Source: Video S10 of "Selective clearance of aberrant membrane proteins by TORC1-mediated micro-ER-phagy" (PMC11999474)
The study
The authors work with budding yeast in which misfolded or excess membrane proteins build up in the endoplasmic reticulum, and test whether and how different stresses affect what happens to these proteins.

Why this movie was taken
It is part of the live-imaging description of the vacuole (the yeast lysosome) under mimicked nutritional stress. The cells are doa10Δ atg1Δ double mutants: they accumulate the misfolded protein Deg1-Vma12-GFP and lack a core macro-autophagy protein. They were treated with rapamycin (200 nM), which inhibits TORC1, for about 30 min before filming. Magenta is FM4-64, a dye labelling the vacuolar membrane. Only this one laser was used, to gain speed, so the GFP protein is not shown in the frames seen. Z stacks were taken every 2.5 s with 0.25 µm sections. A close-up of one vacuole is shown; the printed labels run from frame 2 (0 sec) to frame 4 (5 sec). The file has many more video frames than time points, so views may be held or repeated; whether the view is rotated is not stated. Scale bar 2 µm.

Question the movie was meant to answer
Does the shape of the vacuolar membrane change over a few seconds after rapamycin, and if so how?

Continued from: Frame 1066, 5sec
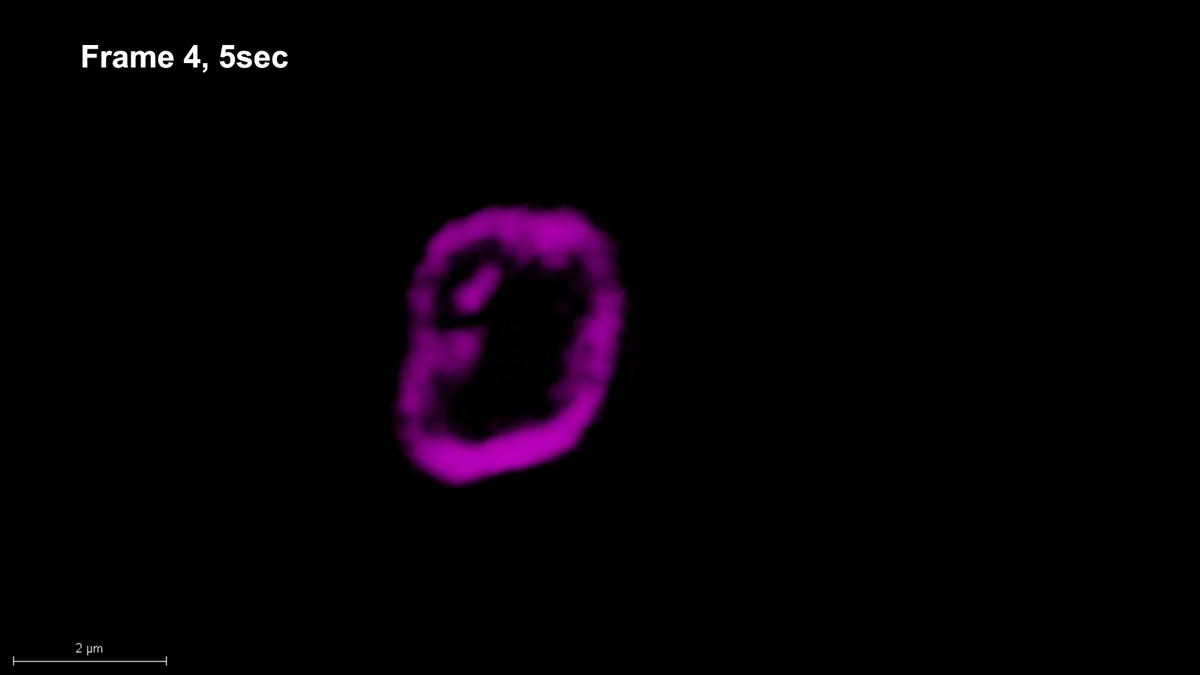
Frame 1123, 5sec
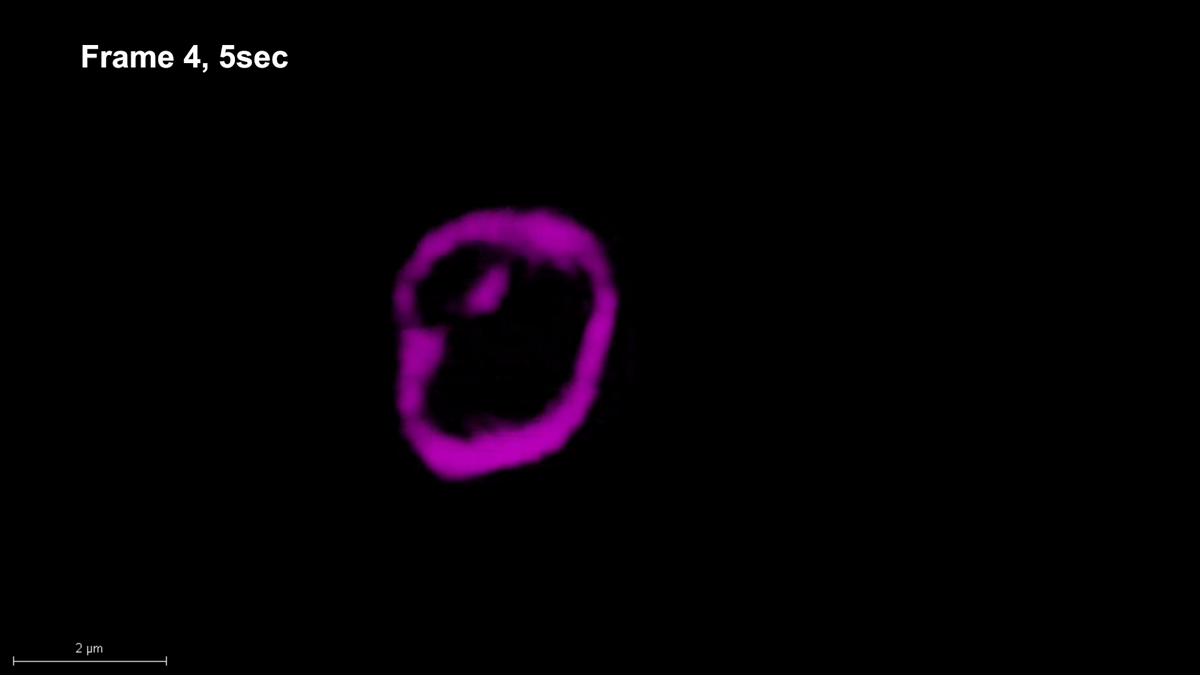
The vacuole has probably not remodelled within this time point: the clock stays at 5 sec, and the side walls narrow smoothly from dim sheets to crisp FM4-64 lines, as in a turn back to edge-on. The shoulder on the weaker wall draws back about 0.5 µm, while the luminal body shifts only slightly the other way. They therefore lie at different depths, and neither is retracting.

The body keeps its slanted form and stays mostly ringed by dark lumen, so a microautophagic vesicle remains plausible. Faint haze, about a fifth of the body's strength, reappears at its lower end only near this angle, and its upper end still nearly meets the wall, so scission is unproven.

The shoulder's level edge coincides with an abrupt step in wall thickness. Since it stayed level throughout the turn and the outer outline has no matching jump, a sharply bounded fold now looks likelier than a scanning jump, though local movement is not excluded. Across the three time points, the infolded membrane changed form within seconds; without an untreated comparison, the movie cannot assign this to TORC1 inhibition.

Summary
The yeast vacuole degrades material that crosses its membrane. TORC1 on that membrane restrains autophagy, and rapamycin relieves the restraint, mimicking starvation. With Atg1 missing, macro-autophagy is blocked, so ER carrying Deg1-Vma12 would need another route, such as microautophagy, in which the vacuolar membrane folds inward and pinches off; ER whorls can enter the vacuole this way without Atg1 (PMC4163648).

At 0 sec, FM4-64 shows a slack, angular vacuole with an infolding about 0.5 µm deep, made of a strong lobe and a dim tip at different depths. At 2.5 sec the lobe is a rounded knob, and a dim spot lies about 0.4 µm beyond where the tip was. At 5 sec an elongated body, about 0.7 by 0.35 µm, has replaced the knob at the same place and depth, mostly ringed by dark lumen, and a shoulder projects from the weaker side wall. The outlined area stays within about 4%. Smooth changes within each time point are best explained by turning one 3D stack. The sequence fits infolding followed by scission, but neither the cut nor any cargo was seen.

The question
Partly answered. The vacuolar membrane very probably changes shape within seconds. Each stack is turned in the same way and returns to its own starting view, whereas no view at one time point reproduces the next, so viewing angle alone does not explain either change. The 5 sec change is the larger.

Scission is not established. A second movie of the study evidently shows the same vacuole for longer, without printed times. There the body stays separate in the next stack, is joined to the weaker wall by a stalk in the following ones, and then merges into a thickening of that wall. Either a free vesicle docked there, or the body was a bent infolding attached out of view. Nor does the movie show that rapamycin caused the changes, since it has one vacuole, three time points and no untreated control.

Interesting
The luminal body at 5 sec has no resolved interior, looks flattened, and carries about as much dye as the knob's protruding part. It could be a collapsed vesicle, membrane wrapped tightly around thin ER, or a still-attached fold. Its origin from the knob is likely; its detachment is uncertain, and the later stalk weakens it. Bleaching the wall's membrane marker and watching whether the body loses signal would test continuity; correlative electron tomography would reveal cargo.

Membrane changed at two places. The dim tip at 0 sec, the spot and strand at 2.5 sec and the shoulder at 5 sec lie on the same side in depth, opposite the knob, so they may be one second site of folding; the link is a guess. In other work, microautophagic degradation of a vacuolar membrane protein after rapamycin needs ESCRT (PMC7542719), so faster volumetric imaging with and without ESCRT function could test both sites.

The vacuole is angular, with a flattened base at 0 and 2.5 sec that is slanted at 5 sec. Its membrane may exceed its volume, easing infolding, or a neighbour such as the nucleus may press on it; in another movie of the study, a GFP-labelled ring, probably nuclear envelope and ER, sits in a concavity of the vacuole. Rapamycin can also make the nucleus–vacuole junction bulge inward (PMC12934144). Mild hypotonic swelling and a junction marker would separate these.

